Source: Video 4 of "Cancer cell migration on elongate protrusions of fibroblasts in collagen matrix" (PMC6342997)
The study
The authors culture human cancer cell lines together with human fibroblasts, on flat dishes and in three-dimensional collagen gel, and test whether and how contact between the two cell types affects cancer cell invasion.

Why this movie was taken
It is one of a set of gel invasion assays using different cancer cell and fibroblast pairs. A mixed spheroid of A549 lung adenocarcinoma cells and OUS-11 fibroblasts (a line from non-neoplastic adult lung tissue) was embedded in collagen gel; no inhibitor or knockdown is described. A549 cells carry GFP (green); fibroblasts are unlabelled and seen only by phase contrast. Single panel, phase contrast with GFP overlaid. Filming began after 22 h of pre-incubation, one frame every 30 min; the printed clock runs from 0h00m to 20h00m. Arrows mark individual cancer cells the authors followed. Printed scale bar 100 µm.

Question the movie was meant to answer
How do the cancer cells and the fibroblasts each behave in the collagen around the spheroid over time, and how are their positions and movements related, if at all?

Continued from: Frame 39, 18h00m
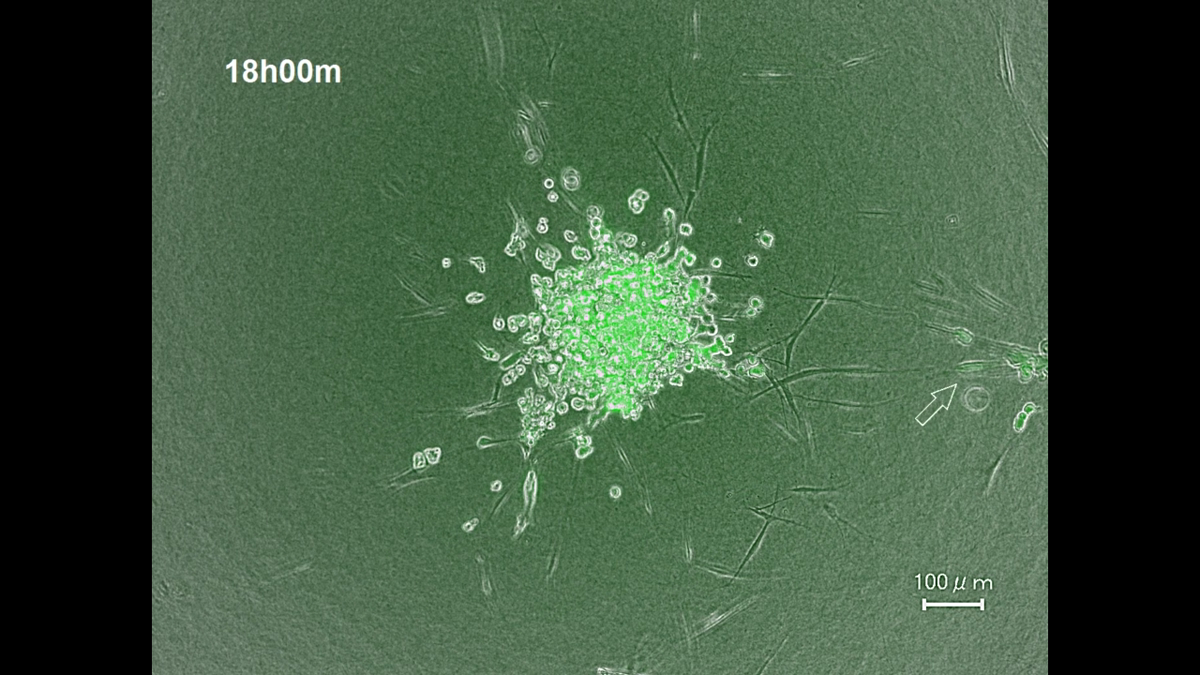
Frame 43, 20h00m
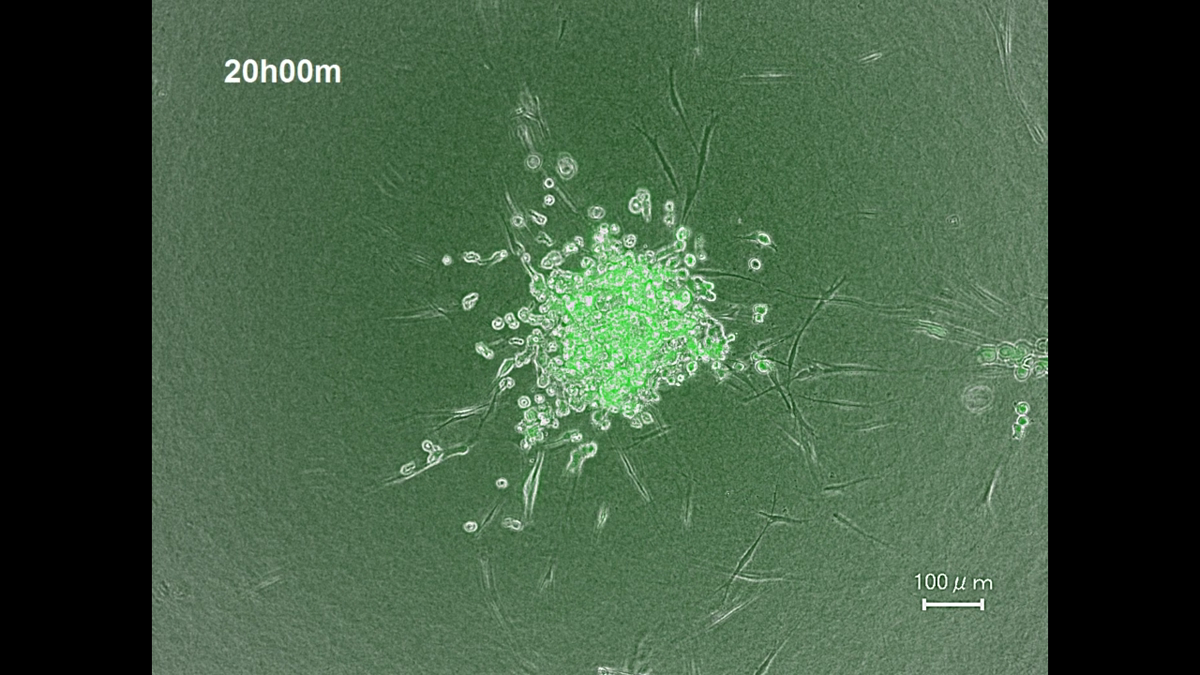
The arrowed A549 daughter catches up with the cells ahead: it advances roughly 70 µm along the fibroblast route by 19h00m and joins their cluster, where it can no longer be told apart. The cluster then opens into a file of rounded cells, probably as their adhesions rearrange. Traffic there runs both ways: an elongated GFP-bearing cell from the field-edge group moves about 50 µm toward this spheroid along neighbouring processes. The arrowed cell's sister stays put.

At the lower left, the fibroblast's link toward the spheroid disappears in the last half hour, suggesting that its rear released, while its front shows no comparable advance. A cell at that end, probably the one that had turned back, ends about 35 to 40 µm farther out, as if drawn along by the shortening process, while its companions hardly move. Some carrying is therefore likely here.

Below the spheroid, the presumed daughter stretches and moves some 45 µm outward without visible contact; its spindle shape makes its A549 identity less certain.

Overall, fibroblasts act as two-way routes that A549 cells mostly crawl along. Without blocking contact, this movie cannot show that invasion requires it.

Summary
OUS-11 fibroblasts lead invasion, and A549 cells use their processes as routes while also moving some distance on their own. At 0h00m the fibroblasts already reach nearly 300 µm into the collagen. They keep extending, and by 20h00m many lie well away from the spheroid, while most A549 cells stay in or near its enlarged core.

The arrowed A549 cell is two-lobed by 2h30m, rounds by 3h00m and is clearly two cells by 4h30m, probably by division. One daughter transfers to a second, outgoing fibroblast by 6h00m, stalls, then by about 10h30m moves onto a third, which has grown in from beyond the field edge. It crawls along this process in bouts, mostly between 11h30m and 19h00m, and joins GFP-bearing cells at the edge. Its sister moves back and forth, ending nearer the spheroid.

At the lower left, dim rounded cells, probably A549, file outward along one fibroblast by 11h30m, clump at 14h00m, realign by 16h00m, and one turns back by 18h00m. Cells probably gain traction when stretched and lose it when rounded. In other co-cultures, carcinoma cells follow fibroblast-made tracks or are pulled through E-cadherin/N-cadherin contacts (PMC8375131). Such contacts, integrin grip and matrix cutting are plausible here, but none was visualised.

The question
The movie answers partly. Fibroblasts advance through collagen as elongated cells, and the farthest-travelling A549 cell that could be followed stays mostly on or beside them. Between 11h30m and 19h00m it moves outward on a fibroblast that had grown toward the spheroid, so towing by that fibroblast's advance would have moved it the other way. At 3h00m and 11h30m, other cells gain ground on a fibroblast's tip. This favours crawling over towing, although some hauling is possible where fibroblast rears retract, between 3h00m and 6h00m and near 20h00m.

Contact neither guarantees progress nor sets direction. A ragged A549 cell moved nearly 60 µm by 3h00m without visible fibroblast contact. Unseen processes or collagen tracks could have guided it, and with no contact-blocking or cancer-only control, necessity remains untested.

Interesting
First, the presumed daughters of a cell dividing on a fibroblast route later end up far apart, in opposite directions. Division may reset polarity, or each daughter may simply meet different processes. I am fairly confident of the divergence, less so of the division, and not of the cause. Nuclear and polarity reporters, followed through many divisions, would test it.

Second, fibroblast processes grow in from the right-hand field edge from 0h00m, and GFP-bearing cells appear along them from about 5h00m. The arrowed daughter crosses to these cells while one of them moves toward this spheroid. They probably come from another spheroid, so fibroblasts could bridge separate tumour cell groups and carry traffic both ways. Confidence is high that they came from outside the field, moderate about their source; wide-field imaging of paired, differently labelled spheroids would test it.

Third, A549 cells alternate between stretched advance and rounded pauses on persisting processes. Their adhesion to fibroblasts may be intermittent. The pattern is clear in the arrowed daughter but less certain generally. Live adhesion and actin reporters, with integrin or cadherin blocking, would show whether contacts form and break with each bout.

